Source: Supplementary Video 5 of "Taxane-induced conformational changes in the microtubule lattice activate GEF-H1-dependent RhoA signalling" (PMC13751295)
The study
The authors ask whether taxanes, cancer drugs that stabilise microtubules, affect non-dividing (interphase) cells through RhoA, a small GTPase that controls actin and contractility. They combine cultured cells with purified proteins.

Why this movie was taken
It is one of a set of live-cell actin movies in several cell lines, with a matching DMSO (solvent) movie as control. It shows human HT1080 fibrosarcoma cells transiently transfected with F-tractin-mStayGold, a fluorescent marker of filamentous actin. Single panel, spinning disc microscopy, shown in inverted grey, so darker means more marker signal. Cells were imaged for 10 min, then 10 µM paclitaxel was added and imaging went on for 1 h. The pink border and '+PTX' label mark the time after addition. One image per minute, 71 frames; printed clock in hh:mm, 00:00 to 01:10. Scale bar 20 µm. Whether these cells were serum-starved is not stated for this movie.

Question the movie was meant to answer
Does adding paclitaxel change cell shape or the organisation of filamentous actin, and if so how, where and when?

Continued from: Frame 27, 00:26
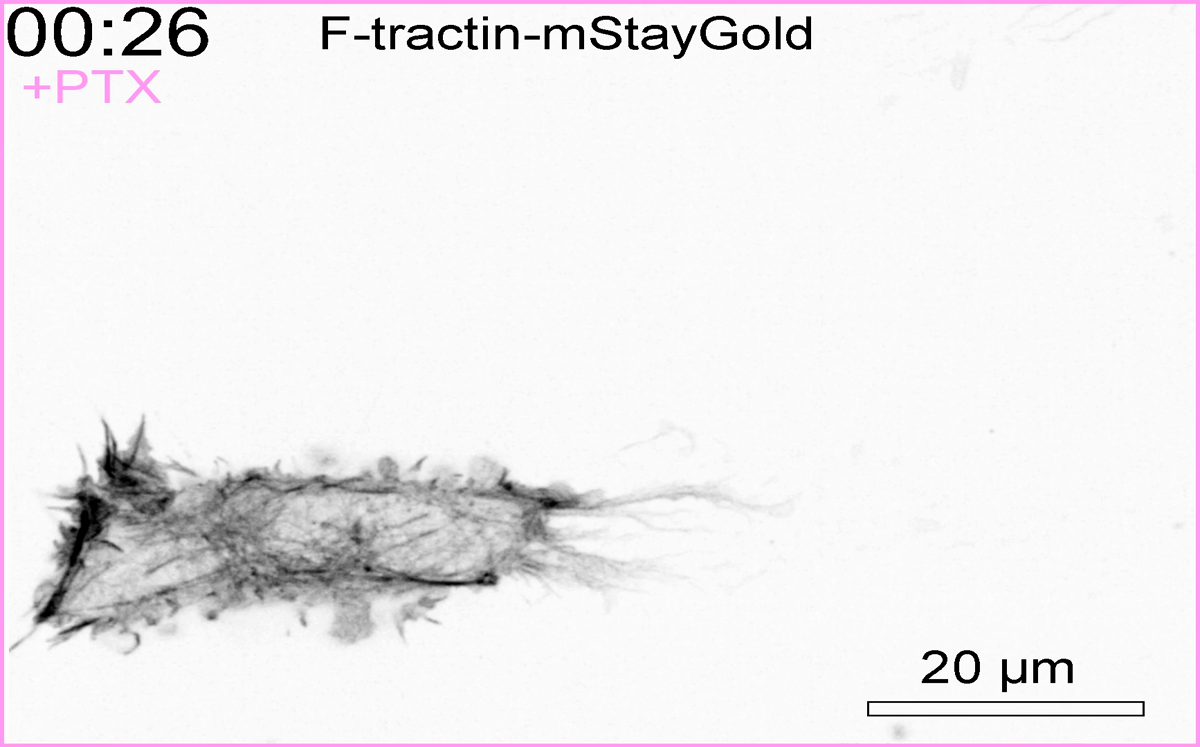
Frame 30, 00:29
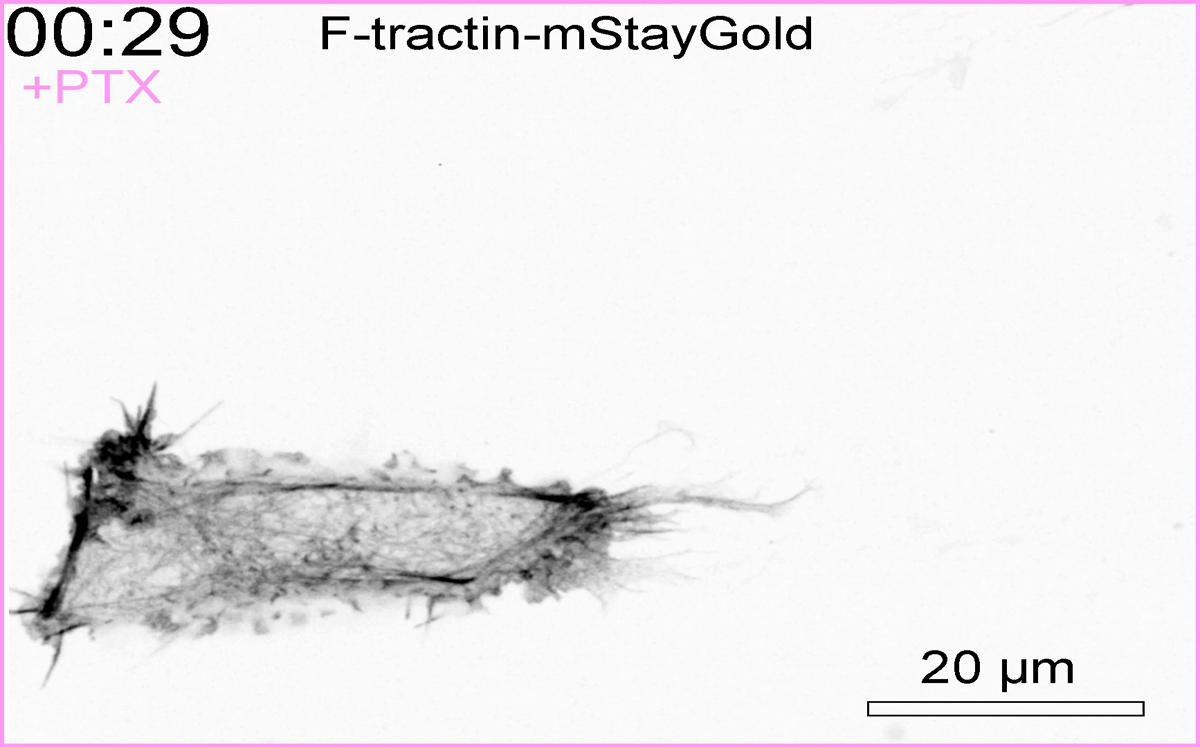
The cell now re-extends the end that had been yielding, while keeping its edges bundled, so contraction and protrusive actin assembly run side by side. By 00:27 a leafy actin sheet grows out from one corner of the blunt end among the retraction fibres. It then spreads across that end, carrying the margin forward by about 5 µm by 00:29. Still-attached fibres probably provide ready footholds for this re-spreading. My picture of a single dominant front therefore no longer holds.

The flank cables grow straighter and more continuous, and by 00:29 an oblique bundle joins them across the base of the new sheet. The dense cable end seen at 00:26 stays within about 1 µm as the margin passes it, supporting an anchored adhesion. The fan hardly advances behind its cable, though its corners sprout spikes, and bundles over the central oval fade, leaving a peripheral frame likely under tension.

The largest flank blebs shrink into smaller ruffles and spikes, perhaps as membrane re-attaches to cortex; pressure need not have fallen.

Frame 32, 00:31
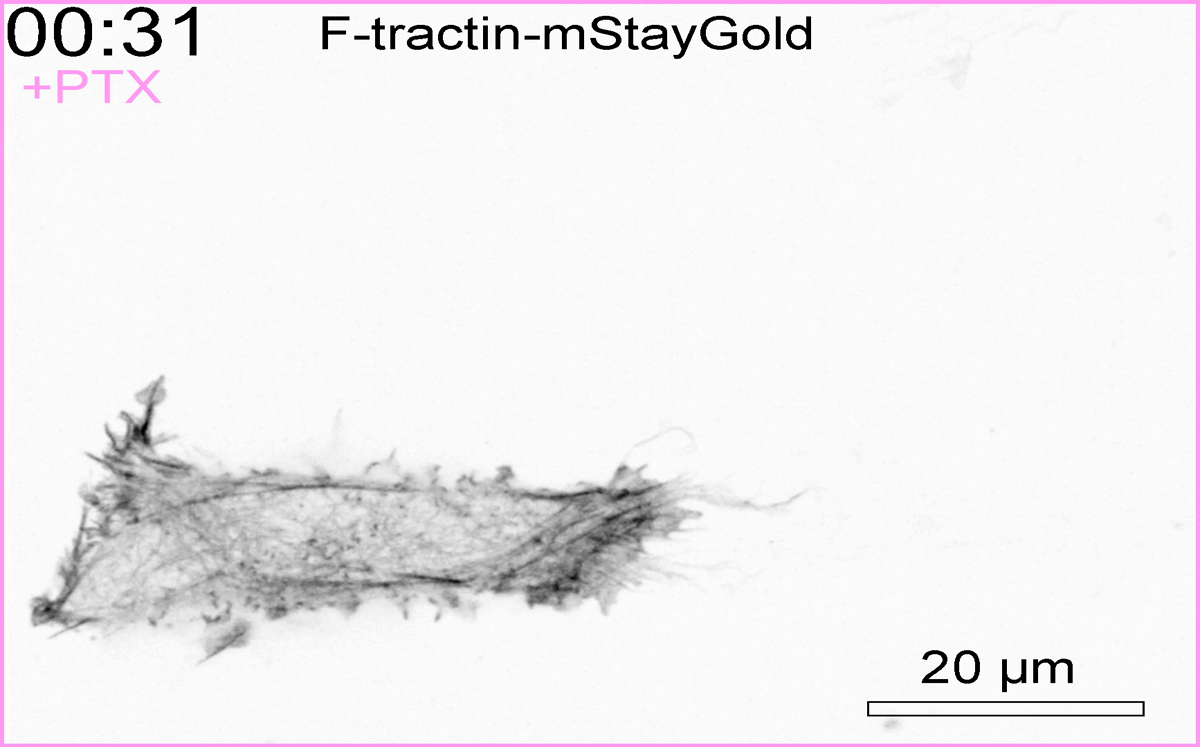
The cell shifts actin assembly away from the fan and toward the re-extending blunt end. The new sheet there advances another 5 µm or so over the retraction fibres, progressively across both minutes. The single oblique bundle at its base becomes several roughly parallel bundles, while the dense cable end beside it disperses into them. New filaments are probably being gathered into bundles as the sheet spreads, with load shared over more adhesions.

At the fan, the thick cable thins by 00:30 and breaks into a fainter, spiky margin by 00:31, and the dense corner frays into spikes, one with a leafy tip. General paling may exaggerate this, but the blunt-end sheet stays dense. Because the margin hardly recoils, the cable was probably dismantled as local tension fell, with its adhesions still holding.

The flank cables persist but look thinner, and small protrusions keep turning over outside them. Bundling under paclitaxel is therefore locally reversible, and the two ends alternate rather than settle into a front and rear.

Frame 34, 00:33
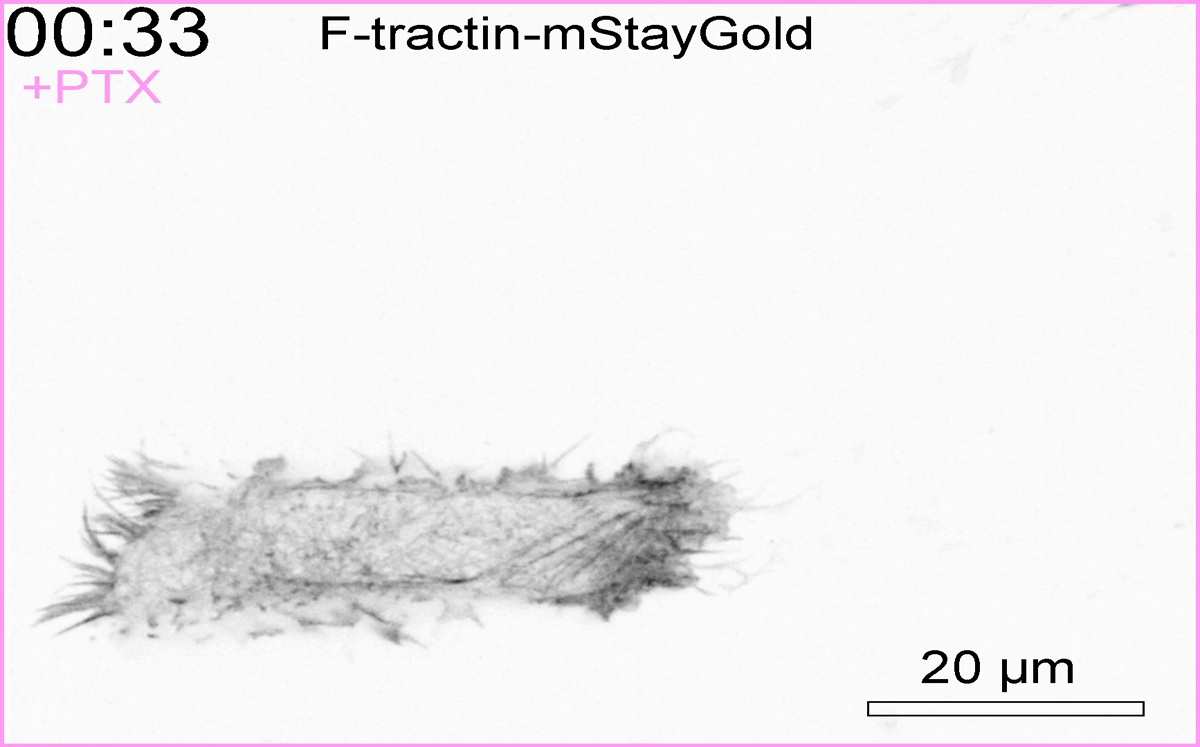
The cell now withdraws its fan as it extends the opposite end, so it briefly behaves as if the former blunt end were the front. At the fan, both corners let go across the two minutes: the dense lower corner breaks into spikes by 00:32, and the body margin there lies about 5 µm further in by 00:33, while the leafy tip on the other corner collapses. The remaining splayed bristles are probably retraction fibres. My view that the fan adhesions were still holding lasted only briefly. With the cable between the corners already dismantled, they probably yielded to tension from the rest of the cell, although adhesion turnover could do the same.

The opposite sheet advances another 2–3 µm and broadens. Its thick oblique bundles spread into thinner, fanning ones, as if load is being shared among more anchors. The flank cables fade, most clearly on one side, with leafy ruffles and spikes outside them. Contraction therefore persists without locking actin into stable bundles; RhoA activity remains unseen.

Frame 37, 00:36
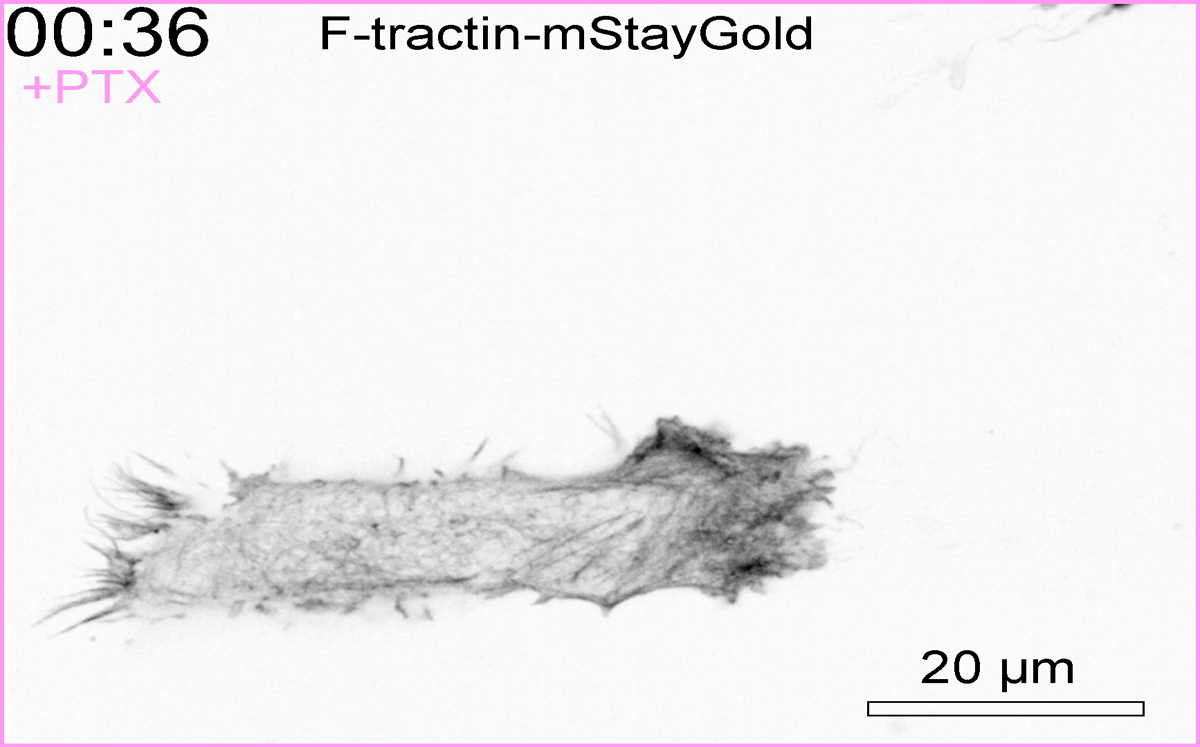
The cell is committing more strongly to the former blunt end as its front, suggesting that protrusion can outpace contraction about 25 minutes after paclitaxel. Its leading margin advances roughly 7 µm over three minutes. A pale, leafy sheet bursts from one shoulder by 00:34, then fills with actin and becomes a dense, pointed corner by 00:36, probably as new filaments assemble and adhesions form beneath it. Smooth concave edges now span this corner and a stable point on the opposite flank, much as before the drug, so tension is probably being carried between anchors again.

The fan's body margin moves little and its bristles remain attached, so the cell lengthens by about 5 µm. My view that the ends simply alternate therefore needs softening: this front has now persisted for about nine minutes.

Flank ruffles and rounded protrusions become sparse, which would fit easing pressure or firmer membrane–cortex attachment. The neighbour also extends threads and a dense actin patch back into view, hinting at shared recovery.

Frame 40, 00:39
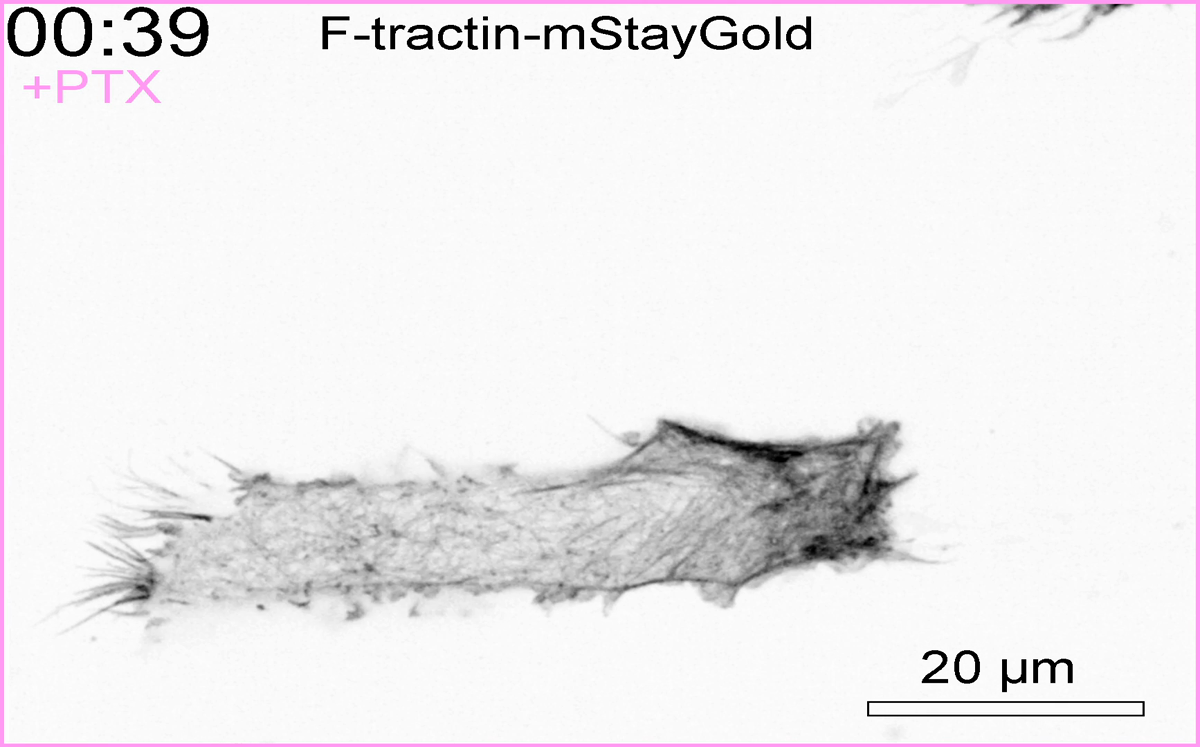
The cell now moves like a polarised migrating cell, with a cycle of protrusion followed by bundling at its new front. The leading sheet advances about 3 µm by 00:37 and another 2 µm by 00:38. It then stalls by 00:39 as a bundle forms across its margin, probably as myosin II gathers newly assembled filaments.

The shoulder follows a similar sequence: a pale flap appears outside it at 00:37 and is gone by 00:38, while actin condenses into a thick concave cable. By 00:39 this cable reaches the new front corner, with its older end nearly fixed, suggesting a long-lived adhesion. On the opposite flank, a second pointed anchor forms about 9 µm farther forward, so load is probably being passed to newer adhesions.

The rear margin creeps in by roughly 2 µm among its bristles, leaving the cell about 3 µm longer. Small flank ruffles return, so their earlier scarcity was temporary. The neighbour's dense spikes also advance into view, strengthening the case for shared recovery, with contractility still evident.

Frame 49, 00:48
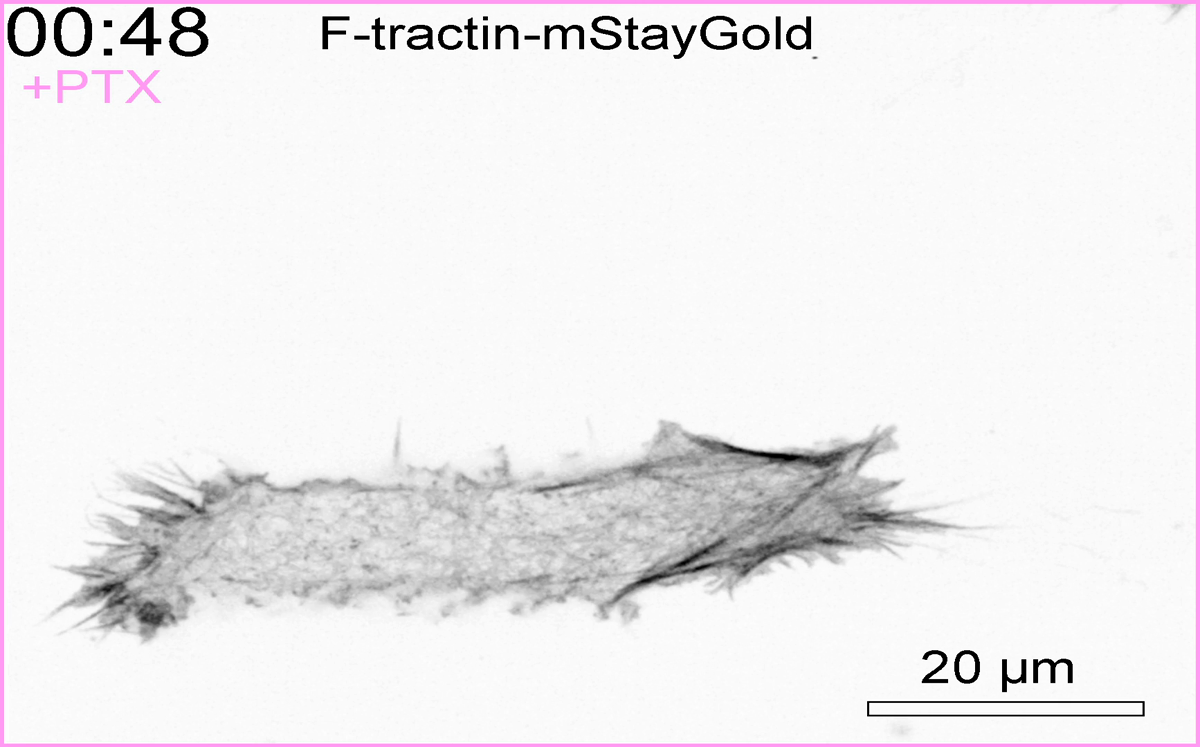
The cell again becomes active at both ends, so my picture of a polarised migrating cell with an established front lasted only briefly. At the recent front, actin first condenses: the cable on the concave edge becomes continuous to the front corner by 00:42, while another thickens along the opposite flank. From there to 00:44 the blunt sheet narrows to a spiky point, advancing about 3 µm at its tip while the margin beside it draws inward, probably because contractile cables squeeze a front held at a few anchors. By 00:48 the dense sheet actin has thinned, leaving spikes and one long oblique bundle between a flank anchor and the front corner.

The rear regains actin from about 00:46, and by 00:48 spiky sheets fill in among its bristles, extending the margin several micrometres. Retraction fibres again probably provide footholds.

The neighbour abruptly withdraws around 00:45, leaving threads, which weakens my case for shared recovery: strong retraction still recurs about 35 minutes after paclitaxel.

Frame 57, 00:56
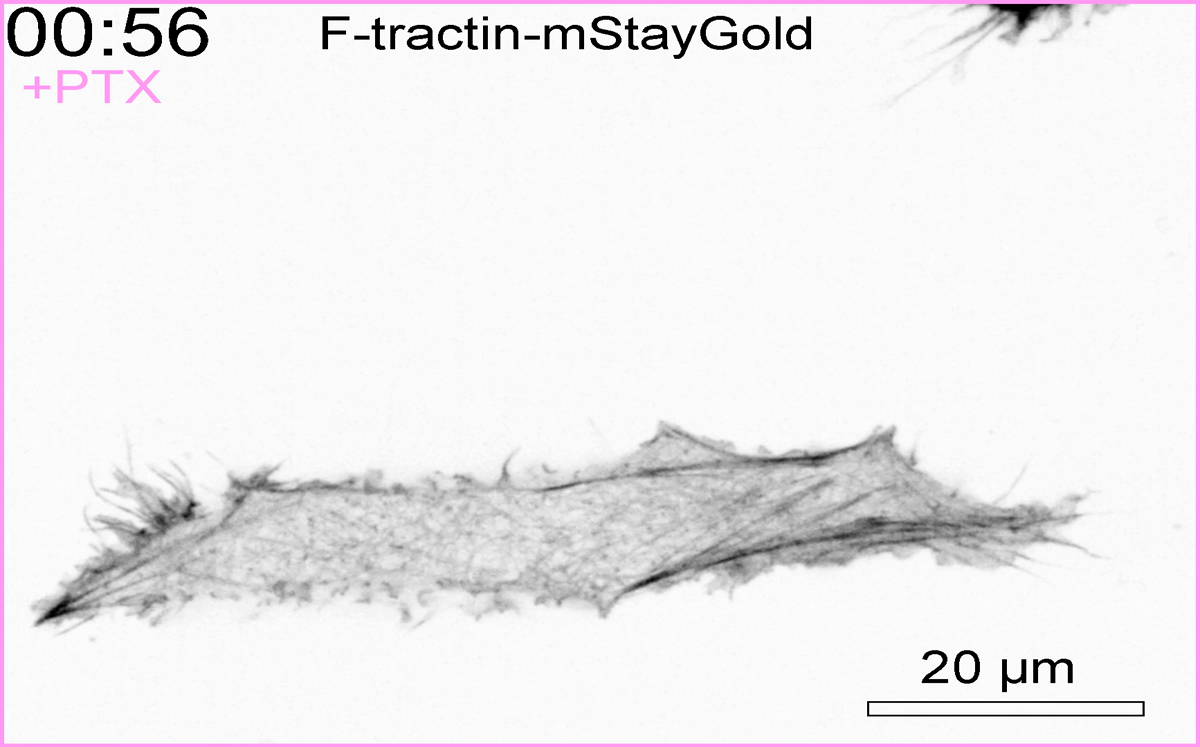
The cell stretches back toward its pre-drug form about 45 minutes into paclitaxel, with protrusion and new anchorage outpacing contraction at both ends. The recent front creeps forward until 00:53, then surges about 6 µm in two minutes as a tapered process. By 00:56 the cell is roughly 75 µm long, close to its original length. The former front corner stays put and becomes a side anchor, with a concave edge running from it to the new process. The thick oblique bundle that ended near that corner fades, while bundles from the same flank anchor extend into the process, so load is probably passing to newer adhesions.

At the opposite end, leafy sheets first fill in around one corner. Their actin then condenses into a dense point by 00:52, with straight bundles converging on it by 00:55, as expected of a strong adhesion maturing under tension.

The neighbour's actin-rich, spiky edge also returns. Early contraction is thus largely reversible in shape with the drug still present, although small flank protrusions continue.

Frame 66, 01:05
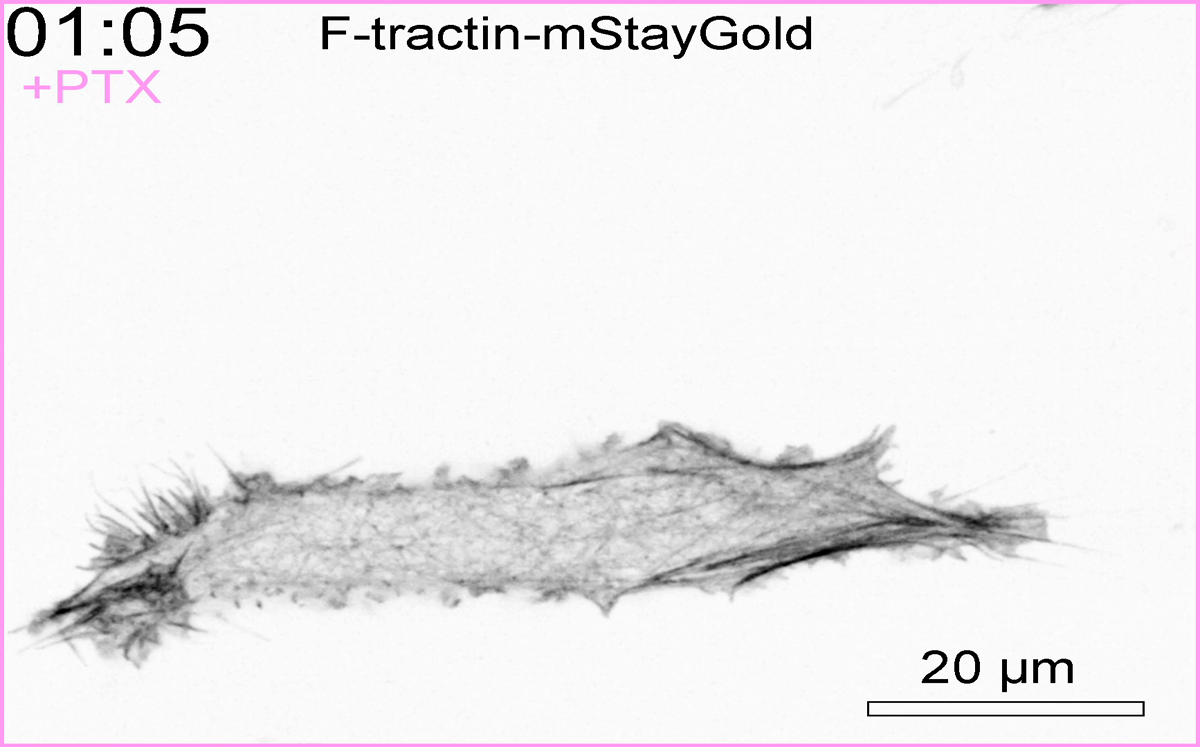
The cell holds its regained length near 75 µm but comes under renewed contractile load at the recently extended process. By 00:58, bundles running from the flank anchor into this process thicken sharply, and they stay dense until about 01:02 before thinning, probably as myosin II gathers its newly assembled filaments. The process meanwhile narrows, its edge draws in toward a deeper curve, and the tip frays into threads before regaining a small sheet, ending about 2 µm back. A leafy flank protrusion fills with actin at 00:59, becomes a pointed corner by 01:02, and captures the end of a thick bundle, so load probably moves to an adhesion about 9 µm forward. This corner lies within about 1 µm of the flank corners seen before the drug and at 00:39, so the cell may be reusing an old adhesive site.

At the opposite end, the dense point loosens by 01:00, which suggests its adhesion was relieved rather than maturing steadily. From 01:02 a ruffling sheet grows beside it, becoming actin-dense and several micrometres wide.

The neighbour withdraws again by 00:58, leaving threads, so its recovery was temporary. In the paper's DMSO movie a cell's narrow process also withdraws before any addition, so such late retraction cannot be assigned to paclitaxel.

